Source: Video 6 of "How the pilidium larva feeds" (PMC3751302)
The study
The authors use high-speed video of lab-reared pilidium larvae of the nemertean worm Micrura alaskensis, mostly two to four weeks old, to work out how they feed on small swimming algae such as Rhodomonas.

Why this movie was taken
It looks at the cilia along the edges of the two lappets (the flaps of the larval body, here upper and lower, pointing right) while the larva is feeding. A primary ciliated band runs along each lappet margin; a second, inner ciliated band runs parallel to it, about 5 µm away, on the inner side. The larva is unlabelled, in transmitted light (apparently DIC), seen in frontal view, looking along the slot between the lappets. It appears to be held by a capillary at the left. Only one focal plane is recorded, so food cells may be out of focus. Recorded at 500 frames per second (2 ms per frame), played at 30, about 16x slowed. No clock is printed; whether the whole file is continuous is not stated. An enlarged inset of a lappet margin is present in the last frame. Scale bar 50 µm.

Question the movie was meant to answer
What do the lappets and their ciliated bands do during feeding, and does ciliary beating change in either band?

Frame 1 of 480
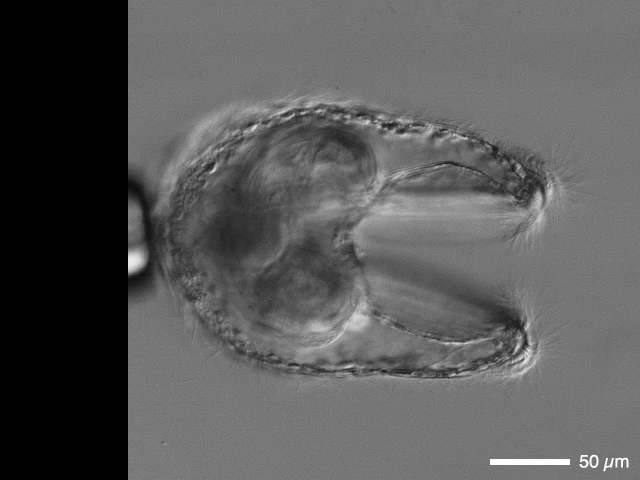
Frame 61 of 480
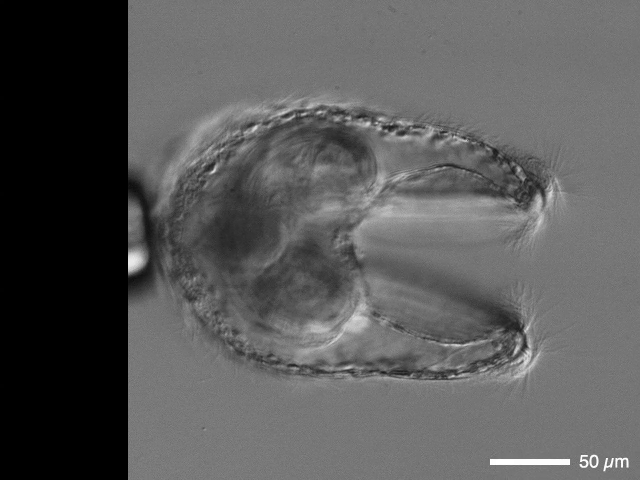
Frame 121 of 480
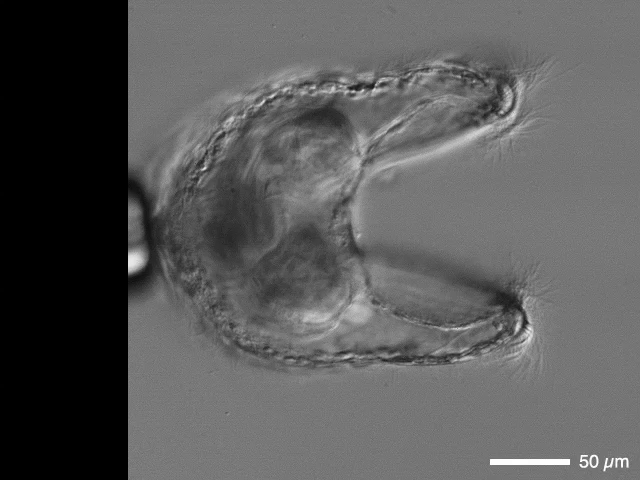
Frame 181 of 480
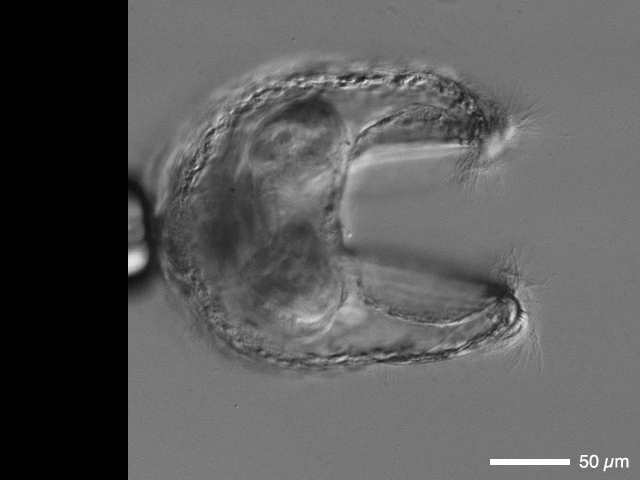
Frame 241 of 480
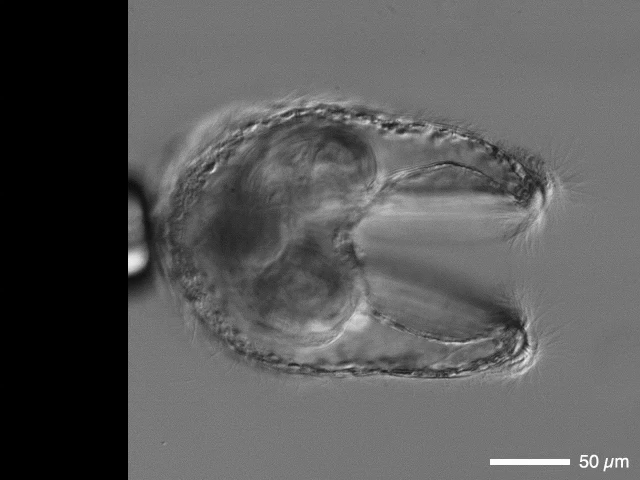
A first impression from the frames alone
Cilia of the nearly still lappet switch within about 10-15 ms of the opposite lappet's first movement, suggesting a fast body-wide command. The lower lappet flexes only about 6 µm, yet its outer cilia stop and swing back, and its vestibular cilia begin to beat, within about 10-15 ms of the upper lappet's first movement. Purely local contact on the upper lappet would not explain this. If the trigger lay at the upper tip, the tissue path through both lappets and the vestibule wall would be very roughly 200-300 µm, implying conduction of tens of mm/s. That is too fast for diffusion or an ordinary intercellular calcium wave and fits electrical or neural conduction. A central or out-of-plane trigger, or a flow disturbance felt by the lower lappet, would shorten the path.

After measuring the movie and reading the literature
Both lappets' cilia switch soon after one moves
When this tiny worm larva flicked open one flap to swallow a cell, in the three captures that could be timed the cilia on its other flap changed their beating about one to two hundredths of a second later, a switch the authors had already shown and whose cause, nerve signal or water and body movement, these movies cannot settle.

A pilidium captures prey by flicking a lappet open; its outer, swimming band of cilia then pauses and an inner band rises to fence the exit. The first reader noticed that the lappet that hardly moves switches its cilia almost as soon as the other moves, and proposed a fast body-wide command. The deciding tests (blocking nerves, imaging calcium, a water pulse without contact) cannot be made on these movies, so the cause stays inferred.

The timing is real. In this one capture the upper lappet starts at frame 76. The lower outer band reverses at 80-81, about 8-10 ms later, and the lower inner band at 82, about 12-14 ms later (visible). The second half of the file is a replay. Video 8 adds two captures in which the opposite inner band reverses about 15-20 ms after movement begins: 3 of 3 timed captures, in 2 movies. Only one of the three has a truly still lappet. The outer band is timed once. Video 7 failed the same rule and looks slower by eye; Video 5 gave no test; Video 4 was not measured.

The inference is weaker. The lower tip, stomach and funnel wall shift within 2-4 ms of the upper lappet's start while the capillary does not, and in all three captures the opposite inner cilia are first bent the wrong way. I read that as passive drag. It is a mechanical cue that precedes the switch, which is the first reader's own refuting condition. The food cell appears, out of focus, only from about frame 86, so no path length or conduction speed can be assigned.

Neural coordination is still the better account, at about 65%. Pilidia have marginal nerves and nerve nets spanning the lobes, the authors could not provoke larvae by touching the margins, and long-range ciliary coordination elsewhere often needs nerves. In Platynereis, collar receptors drive muscle and ciliary closure within tens of milliseconds. 'Body-wide' overstates it: in both Video 8 captures the entry-side inner band stays flat.

The source paper already contains the core. Figure 5B is this capture and says both lappets switch; Figure 5C plots the lower lappet's switch, within about 15 ms. The discussion says the whole animal responds and infers nervous control. Only the frame-by-frame order and the early wrong-way deflection remain. Interest is low.

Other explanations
1. Mechanical or flow self-stimulation (about 30%, as trigger or contributor). For: lower tip, stomach and funnel wall move by 77-78; inner cilia of the opposite lappet are first deflected the wrong way in 3 of 3 captures (main 76-81; Video 8 capture 1, 48-54; capture 2, 199-204, weaker). The finder's own refuting condition, cilia displaced before they switch, is therefore met. Viscous coupling over about 60 µm takes a few ms (inference). Against, but not decisive: the paper says larvae were unmoved by needles and balls touching the margins, which is not a test of flow; the entry side is spared.
2. Passive drag alone, no change of beat (about 3%). Against: inner cilia reverse against their early deflection and go on to erect; the outer band stalls.
3. Central or out-of-plane trigger: compatible with the best explanation; removes the conduction-speed argument. Fig. 5B says the cell was captured far out of focus.
4. Splice or replay artefact (<1%): no jump at frames 70-95; 241 is the replay cut.
5. Intercellular calcium wave or diffusion (about 2%): unlikely only if the path is really 200 µm or more; not tested.

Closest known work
Nearest: PMC3751302 (opened; source): same event, same two-lappet switch, plotted, nervous control inferred. Left as new: only latency per band, the early wrong-way deflection, and a conduction estimate the data do not support.
PMC3670813 (opened): Lineus albocinctus pilidium; marginal neurite bundles and lobar nerve nets. Anatomy only.
PMC6294549 (opened): Platynereis larva; collar receptors sense water disturbance and drive muscles and ciliary closure; median latencies 31.7-42 ms (parapodia), 45.6-65 ms (cilia). Same muscle-before-cilia order; differs in phylum and behaviour (startle).
PMC7017327 (opened): review; long-range coordinated ciliary changes often need nervous control; pilidium has a distinct ciliomotor nervous system.
PMC5531833 (abstract only): Platynereis ciliomotor circuit for whole-body arrests.

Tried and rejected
Results that went against the reading:
- The automatic inner-band rule fires at 76 (main) and 48 (Video 8 capture 1), i.e. at movement onset, because of the early deflection. I used the later zero crossing instead, a choice made after seeing the traces and not blind.
- Video 8 capture 1: the 'still' upper tip moved 3 px (6 by frame 60; about 3 µm) by frame 56, when its cilia reversed, so it is not a still-lappet case.
- Video 8 outer band: capture 2 gave no hit; capture 1's hit (61) is contaminated by an out-of-focus cell. So the outer-band switch is timed only in the main capture.
- Video 7: no hit under the rule in either window (4-ms sampling); movement starts about 79-85 and the change is seen by eye near 101-105, a longer delay.
- Video 5: the left lappet moves from about frame 95, 4 ms after the right at 93; not a test.
Rejected: frames 241-480 as a second event (replay); fixed-reference tracking of the upper tip (saturated; redone). Checks failed on code errors.

